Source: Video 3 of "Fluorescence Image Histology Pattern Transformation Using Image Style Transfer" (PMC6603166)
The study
The authors take grayscale confocal laser endomicroscopy (CLE) images of human brain tumours (gliomas) stained with fluorescein sodium, and use a neural network method, image style transfer, to give them the look of a hematoxylin and eosin (H&E) slide. Reviewers then compare original and transformed images.

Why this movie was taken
It applies the method to CLE video rather than single images. Left, apparently the original CLE recording: brightness is fluorescein, a non-specific dye that collects in the tissue background or extracellular space. Right, apparently the same frames after transformation: the pink and purple are computed from one H&E micrograph of another patient's glioma and are not a real stain. The paper gives a CLE field of view of 400 µm and about 1 s per image; the movie's frame interval, scale and any cropping are not stated. The file has no descriptive caption, so the patient, exact tumour type and whether the tissue was in the brain or a biopsy are unsure.

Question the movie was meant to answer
How do the tissue structures and image artifacts in each CLE frame compare with those in its transformed version, and is anything lost or added?

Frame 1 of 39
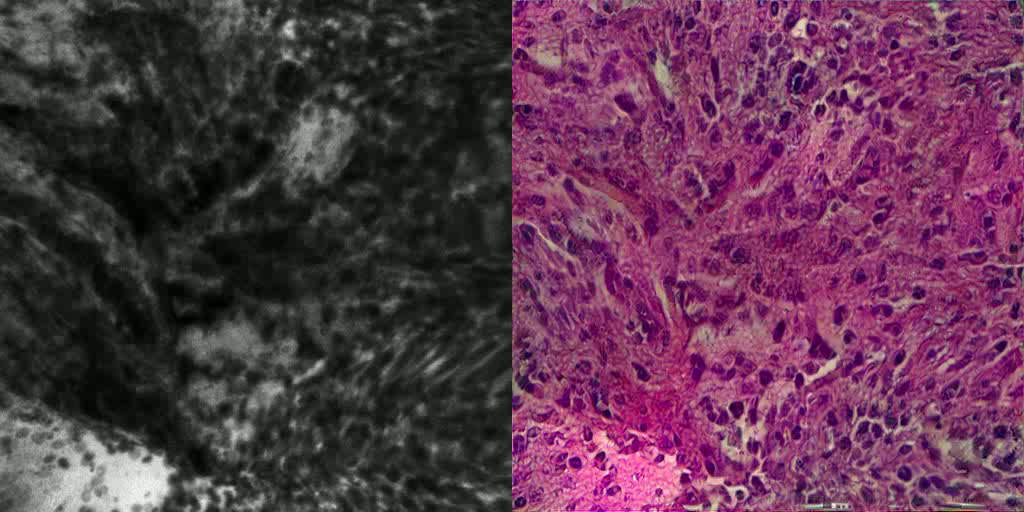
Glioma tissue packs tumour cells, blood vessels and reactive stroma into a fibrillar matrix. Fluorescein does not label tumour cells specifically: in gliomas generally, it leaks through a defective blood-brain barrier and spreads between cells, so cell bodies that exclude it appear as dark silhouettes. Brightness therefore reports dye-accessible fluid, not nuclei or cell identity.

Here the dye is very unevenly distributed. A brilliant pool in one corner holds scattered, rounded, dye-excluding bodies, probably blood cells or loose tumour cells in plasma or leaked fluid; a vessel lumen and a pocket of extravasated dye are both possible. A dark, streaked band borders it, perhaps vessel wall or dense fibrous stroma, although weak dye access or poor focus would also darken it. On the far side, aligned bright streaks suggest elongated cells or fibres with dye running between them, next to a more granular, apparently cellular area.

The transformed version keeps the pool's edge and the main band, but turns the pool pink and fills even the nearly signal-free band with eosin-like texture and purple, nucleus-like bodies. Many have no clear counterpart in the fluorescein image, so they cannot be counted as cells. The coming frames test which structures and artifacts survive this translation.

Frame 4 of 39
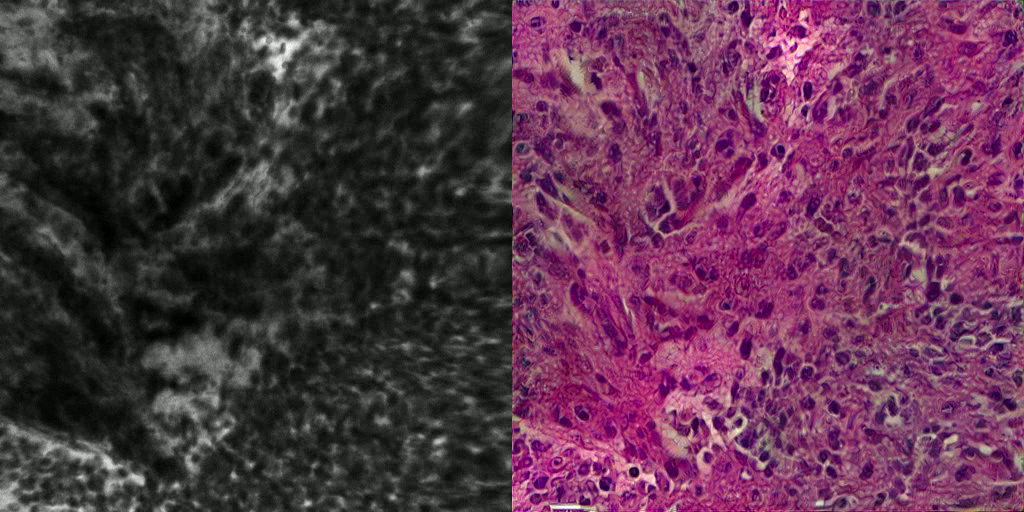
The dye-filled pool gives way to a crowded cell layer: open, bright fluid with scattered bodies becomes, by this frame, a thin fluorescein mesh around closely packed dark bodies. The dark band and the cloudy dye pocket beside it persist, only shifted. At the same time, the patch above the band's fork breaks into strands and a bright interstitial focus emerges near the top. Such simultaneous changes probably mean the probe slid and reached another depth, passing from fluid into its cellular margin; cells moving into the pool are possible but less likely.

The streaks I read as aligned cells or fibres now look doubtful: they turn from oblique to nearly horizontal over grainy, cell-rich tissue, faster than fibres could realign, so motion smear is likelier.

The transformed version follows the pool's crowding with more purple bodies, but it also gives the smeared region convincing elongated "nuclei" and clefts, hiding the artifact.

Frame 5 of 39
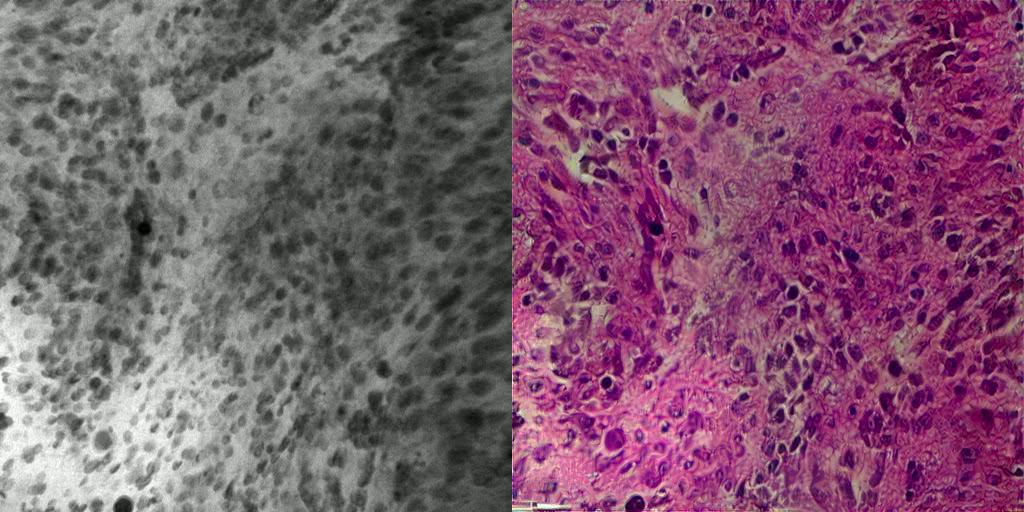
The view has cut to a different site or recording: none of the band, pool or dye pocket survives, so this is not tissue remodelling. Here fluorescein floods the spaces between cells, probably through a leaky blood-brain barrier, and individual cells stand out as dye-excluding silhouettes. They are crowded and vary from small ovals to one much larger round body near the brightest corner, consistent with a cellular, pleomorphic glioma, though silhouettes cannot separate tumour from immune cells. A dark strand between the cells could be a collapsed capillary or a fibre bundle; the sharp black disc on it may be a blood cell or debris. Cells along the far edge look elongated in one direction, through real alignment or motion smear.

The transformed version retains the disc, strand and large body, and many dark cells become purple. But it flattens the brightness gradient, losing information on dye distribution, and adds fibrils and pale clefts to nearly uniform, dye-filled matrix.

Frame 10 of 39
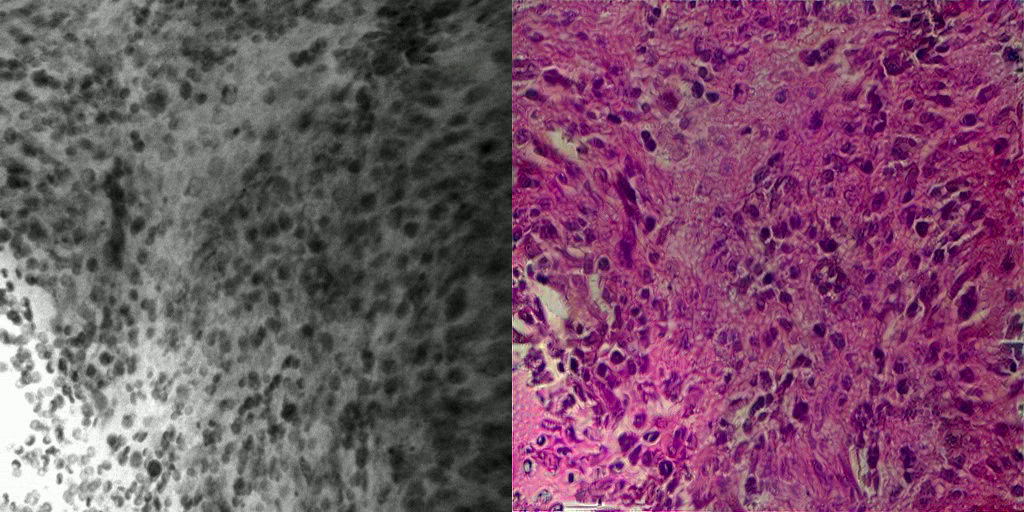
The tumour's cellular margin now borders an open pool of dye-rich fluid. Where cells sat in bright matrix beside the brightest corner, rounded, dye-excluding bodies now lie loose and well separated in nearly saturated fluorescein. They could be blood cells in leaked plasma or tumour cells freed from the matrix. The strand and many neighbouring cells keep their arrangement, so this is the same tissue. The black disc on the strand fades and vanishes while the strand stays, so it was probably a separate body or debris at another depth. I therefore favour a small focal shift that reveals the pool, although probe pressure could also let fluid seep in and loosen cells. A brief streaking at the pool's edge resolved back into round cells, which fits motion smear.

The transformed version drops the disc too and follows many cells, but it gives the open fluid a pink, matrix-like texture and adds pale clefts along its margin, obscuring the fluid–tissue boundary.

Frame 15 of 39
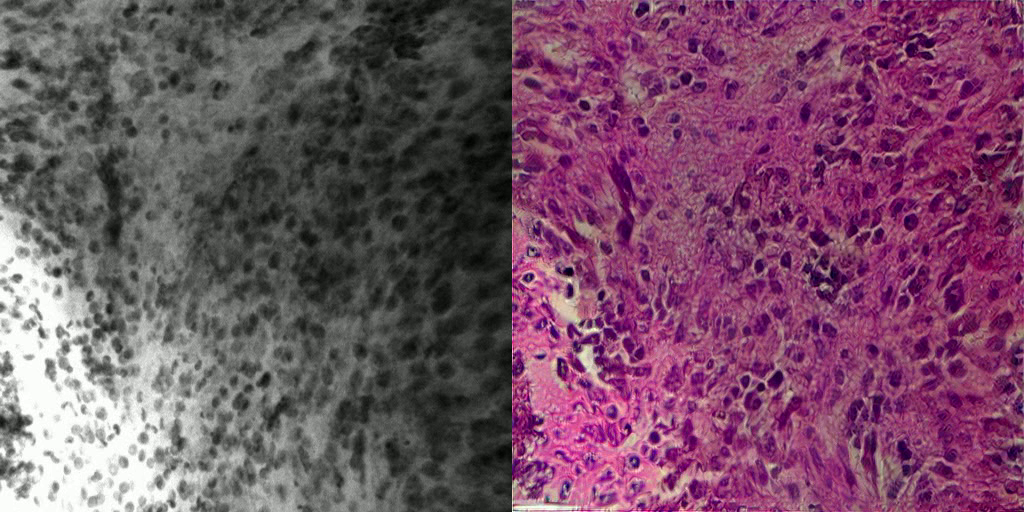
The dye-rich pool is widening along the tumour margin, and its contents are moving independently of the tissue. The strand and the cells around it keep their arrangement, drifting only slightly together, while the loose bodies regroup from frame to frame and a dense clump of them appears at the pool's outer edge. They are therefore probably suspended in fluid rather than held in matrix. Many are small, similar in size and sometimes crescent-shaped, as red cells look when they tilt, so blood in leaked plasma now seems likelier than freed tumour cells. Fluid seepage, perhaps driven by probe pressure, gains ground over my focal-shift reading, though a shift could still contribute.

The transformed version widens its pink zone with the pool but paints the loose bodies as purple, nucleus-like cells; if they are red cells, which lack nuclei, that is misleading. Pale clefts also come and go above the strand although the fluorescein image shows no gap opening there, so they are invented.

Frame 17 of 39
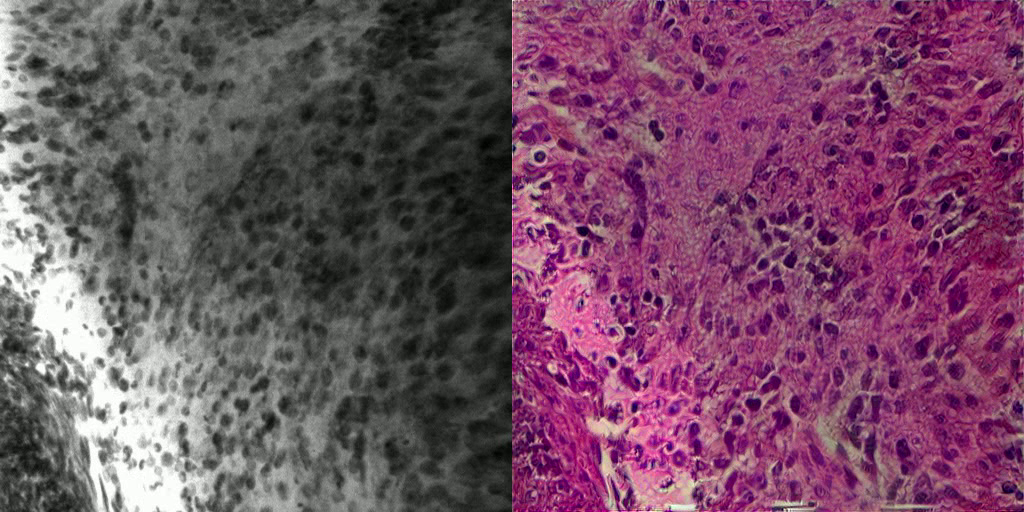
A dense, dye-poor mass is pushing into the fluorescein-rich pool and squeezing it into a narrow channel along the tumour margin. The clump at the pool's outer edge grows into a broad wedge, advancing several times farther than the strand and its neighbouring cells drift, so probe movement alone cannot explain it. The wedge is probably packed red cells from fresh bleeding: its fine, parallel streaks follow the edge facing the pool, as expected if cells slide past one another during the scan. A clot or loose tissue flap remains possible. Bright fluid now also reaches farther up the margin, probably partly displaced by the wedge, while the attached tumour cells hold their arrangement. My earlier "widening pool" was therefore a passing stage, and that clump was probably this mass's leading edge.

The transformed version keeps the wedge and channel but renders the wedge as dense, fibrous, nucleated tissue. If it is flowing blood, a reader could mistake it for spindle-shaped tumour or stroma.

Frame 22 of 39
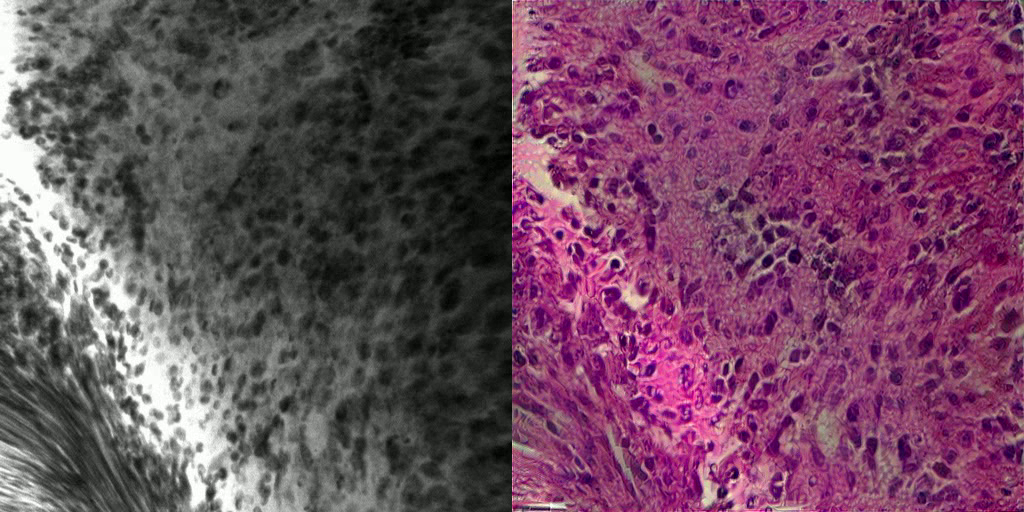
Blood is probably streaming past the tumour margin, fastest far from the tissue and slowest beside it. The wedge advances along the pool, and its core turns from short, grainy streaks into long, smoothly curved ones. Toward the tissue these shorten into slanted ovals, then separate round bodies that regroup every frame. That gradation fits shear: fast cells are drawn out as the scan follows them, while slow ones near the attached tissue keep their shape. A clot or tissue flap now seems unlikely, and the wedge's "pushing" is better read as a shifting stream. Its packing fluctuates, loosening and then crowding again. Whether this is a vessel or bleeding beneath the probe stays open, since no opposite wall is visible. The strand and its neighbouring cells barely move, so the tissue itself is not flowing.

The transformed version turns the streaks into convincing fibre bundles with nuclei, and paints the same dye-rich channel as pink matrix in one stretch and an empty cleft in another.

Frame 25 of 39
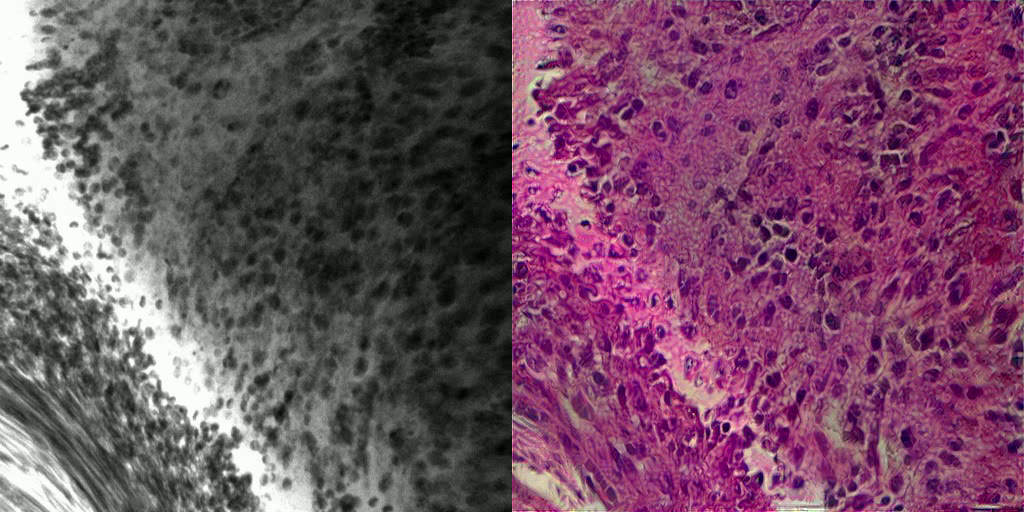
The stream has separated into clearer layers. Between the streaked core and the tumour margin, a thick band of crowded, dye-excluding cells has built up over these frames. The long streaks retreat into the far corner, where they now cross bright, cell-poor fluid, while the band's cells appear as grains and short ovals. Blood in the band is therefore probably moving more slowly than in the core, or the fast stream has shifted away. Beside the tissue, the fluorescein channel loses many of its loose bodies, resembling the cell-poor plasma layer of flowing blood elsewhere; but because the core is also cell-poor in places, low cell density alone does not identify a wall layer. A few faint, ring-like bodies remain, consistent with pale-centred red cells. Early clumping or settling in the band is possible, but its cells still regroup every frame, so it is not a fixed clot.

The tumour margin is retreating. Measured against deep tumour cells that keep their arrangement, fluid has advanced by about 5% of the field's width since frame 22, cutting furthest into the upper margin, and the strand is fading as the fluid nears it. Superficial cells are probably being shifted or washed away, although a change of focus at a sloping surface could look similar.

The transformed version renders the band as densely nucleated tissue, loses most of the faint rings, and still paints parts of the fluid-filled channel as empty clefts.

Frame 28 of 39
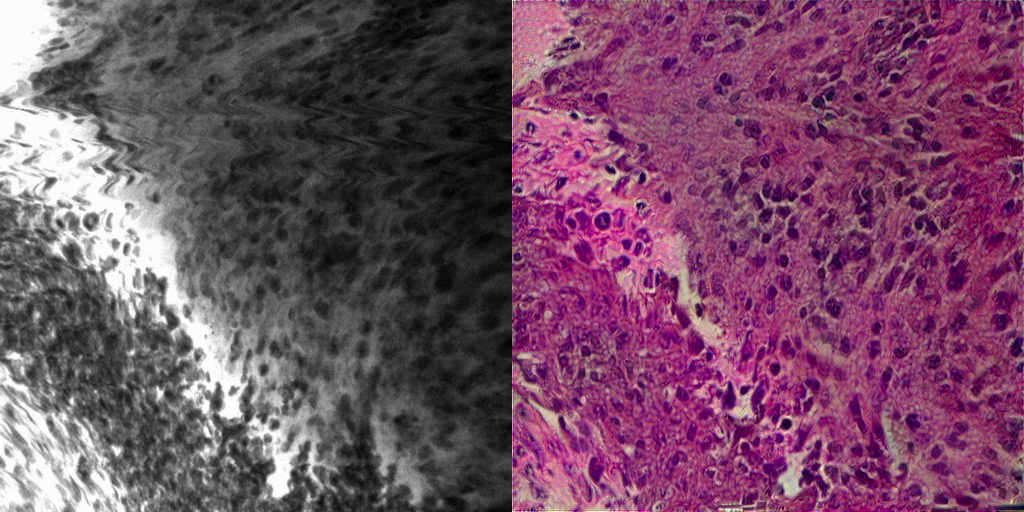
The blood beside the tumour may be slowing. The long streaks of its fast core shorten and fragment, although some slanted ones remain in the cell-poor far corner, and crowded, dye-excluding cells now fill most of the space up to the margin. The narrowed fluorescein channel is bridged by clumps of cells at its lower end, which could be early aggregation or simply crowding. Because smear length also depends on probe motion, the slowing is tentative.

The margin keeps giving way. Relative to deep tumour cells, fluid has advanced another 5% or so of the field's width since frame 25, and the dark strand, once well inside the tissue, can no longer be seen. Its cells may have been washed off or carried out of focus.

Probe or tissue motion is now plain: in the current frame, the same scan lines zigzag through fluid, margin and deep tumour together, which independent blood flow could not do. Below the jolt, deep tumour cells largely keep their arrangement, so any loss is confined to the surface. A larger ring-shaped body with a dark centre, in the fluid just below it, may be a white cell, a loose tumour cell or a motion-stretched red cell.

The transformed version softens the zigzags into wavy, fibre-like texture, hiding the artifact, and turns that ambiguous body into a convincing nucleated cell.

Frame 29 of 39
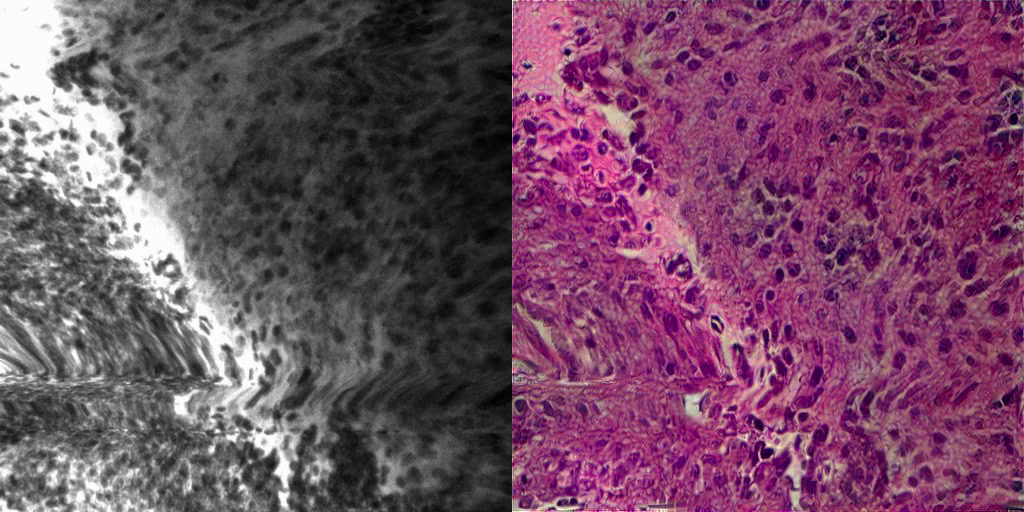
The blood beside the tumour is being jerked rather than simply slowing. Partway through this scan its cells stretch into long slanted streaks reaching almost to the margin, then abruptly flatten into thin slivers before becoming grainy again. In a line-by-line scan, that sequence fits cells briefly moving with the scan and then against it, probably a surge and recoil. The deep tumour bends in the same lines, so the probe or tissue moved too, but it curves smoothly while the blood breaks sharply, suggesting that the looser blood slid relative to the tissue. A pulse is also possible. My earlier slowing is therefore unproven, because streak length changes within one scan.

Higher up, the zigzags are gone and deep tumour cells are back in their old arrangement, but the margin is not unchanged. Over the two jolted frames the fluid gained about another 5% of the field's width, faster than before, and the crowded cells that formed the upper margin are largely replaced by loose ones. The jolt may have dislodged them or shifted the focal plane. At the lower margin a dark, tightly packed clump now stands out, either gathered blood cells or tissue cells newly in focus. A clump with a bright centre touches the margin, but I cannot link it to the earlier ring-shaped body.

The transformed version turns the stretched blood into fibre-like tissue, partly hides the break, and renders a displaced dye pocket as an empty cleft.

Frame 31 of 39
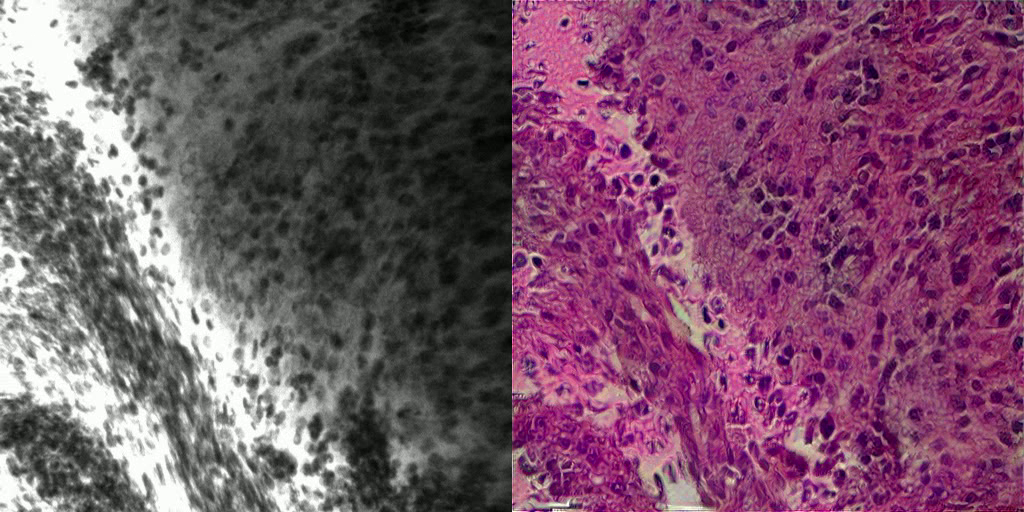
Blood is now sorting into a narrow stream flanked by fluid. After the jolt, its cells stretch into long streaks running parallel to the tumour margin, then shorten into slivers and grains as the stream narrows. Fluorescein-rich fluid opens on its far side, with loose, dye-excluding cells in it, and isolates a dense, unstreaked mass of cells in the corner. The streaks follow the margin and lie between the deep tumour and this corner mass, neither of which is smeared, so a local current is likelier than probe motion. This revises my earlier view that flow is fastest farthest from the tissue: the fast lane has shifted. The corner mass may be slow, aggregating red cells; an early clot or opposite tissue edge is possible.

The deep tumour is straight again, its arrangement intact, confirming that its bend was motion. The bright-centred clump has left the margin, so it was probably not firmly attached. The dark clump at the lower margin, by contrast, holds its place and outline while stream cells regroup, so it is probably attached: settled or clotted blood cells, or a tuft of tissue.

The transformed version turns the stream into a spindle-cell bundle and paints its flanking fluid as both pink matrix and empty clefts.

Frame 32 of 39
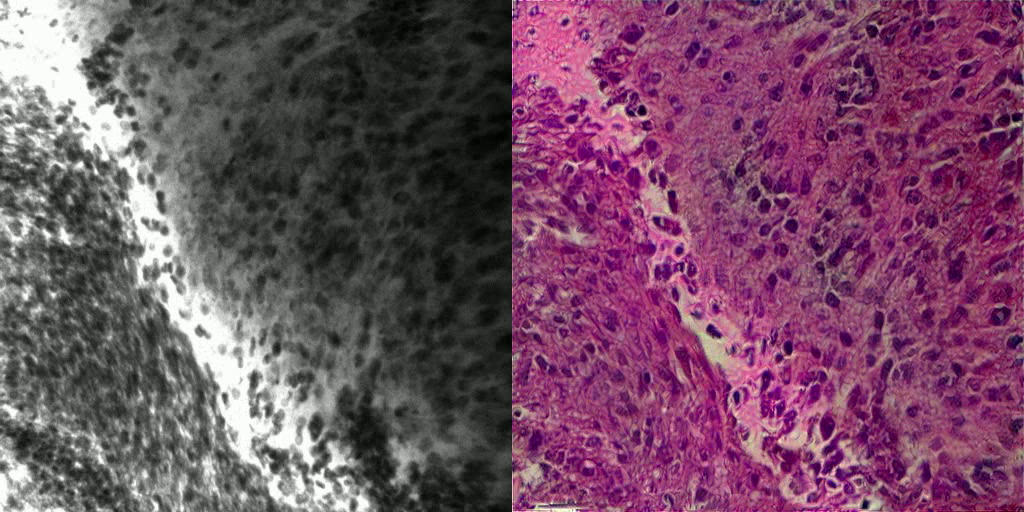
Blood has refilled the fluid gap: within one frame, crowded, dye-excluding cells occupy most of the bright space that had separated the stream from the corner mass. My "sorting" into a narrow stream was therefore a passing thinning of the suspension, not a stable separation. Cells near the edge facing the tumour are still drawn out parallel to the margin, while those farther away are short grains or nearly round. The fastest movement or strongest shear thus probably still lies along that edge, with slower blood behind it. The corner mass is smaller and blends into its surroundings, which weakens the fixed-clot and opposite-tissue readings, although arriving cells could partly cover it.

Beside the tissue, the fluorescein-rich channel stays open, with its loose cells regrouped, and the deep tumour holds its arrangement.

The transformed version replaces the refilled gap with nucleated, tumour-like tissue, erasing the boundary between blood and solid tissue except at the channel, part of which it still paints as an empty cleft.

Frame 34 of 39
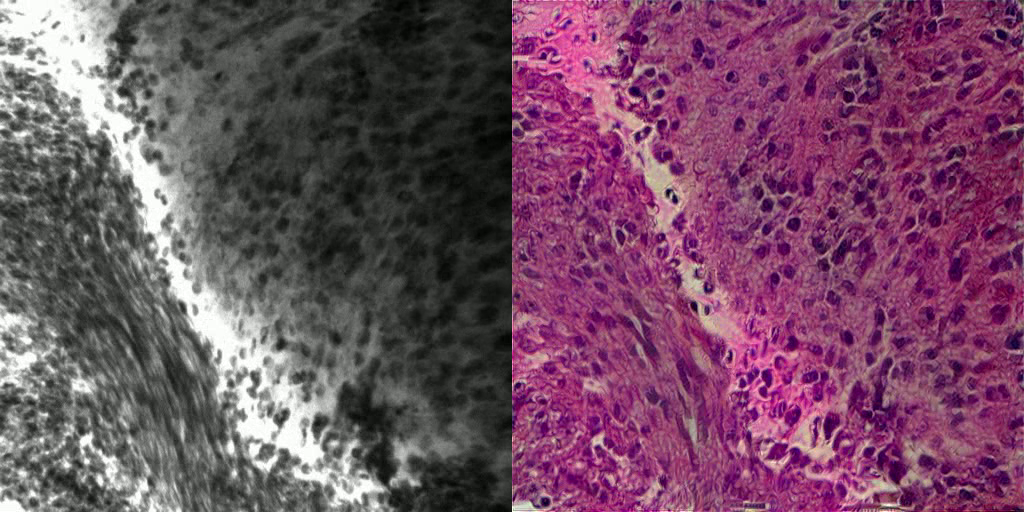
Blood is again running fast in a lane beside the tumour margin. The short grains there lengthen progressively into long, gently curved streaks, while cells on the lane's far side stay round and unsmeared, gathering in loose clumps as fluorescein-rich gaps reopen between them. Deep tumour cells keep their shape and arrangement, so local flow explains the streaks better than probe motion. Because this lane and its flanking fluid have returned near where they were before the refill, I should not have dismissed the sorting as merely a passing thinning: it probably recurs as flow rises and falls. Pulsation is possible, but unproven without frame timing. The far-side clumps could be slow, aggregating red cells.

Loose cells still regroup in the plasma-like channel and crowd at its lower end.

The transformed version turns the lane into a spindle-cell fascicle, even opening pale slits between streaks, and fills much of the far-side fluid with nucleated tissue. It paints the channel as an empty cleft above and pink matrix below.

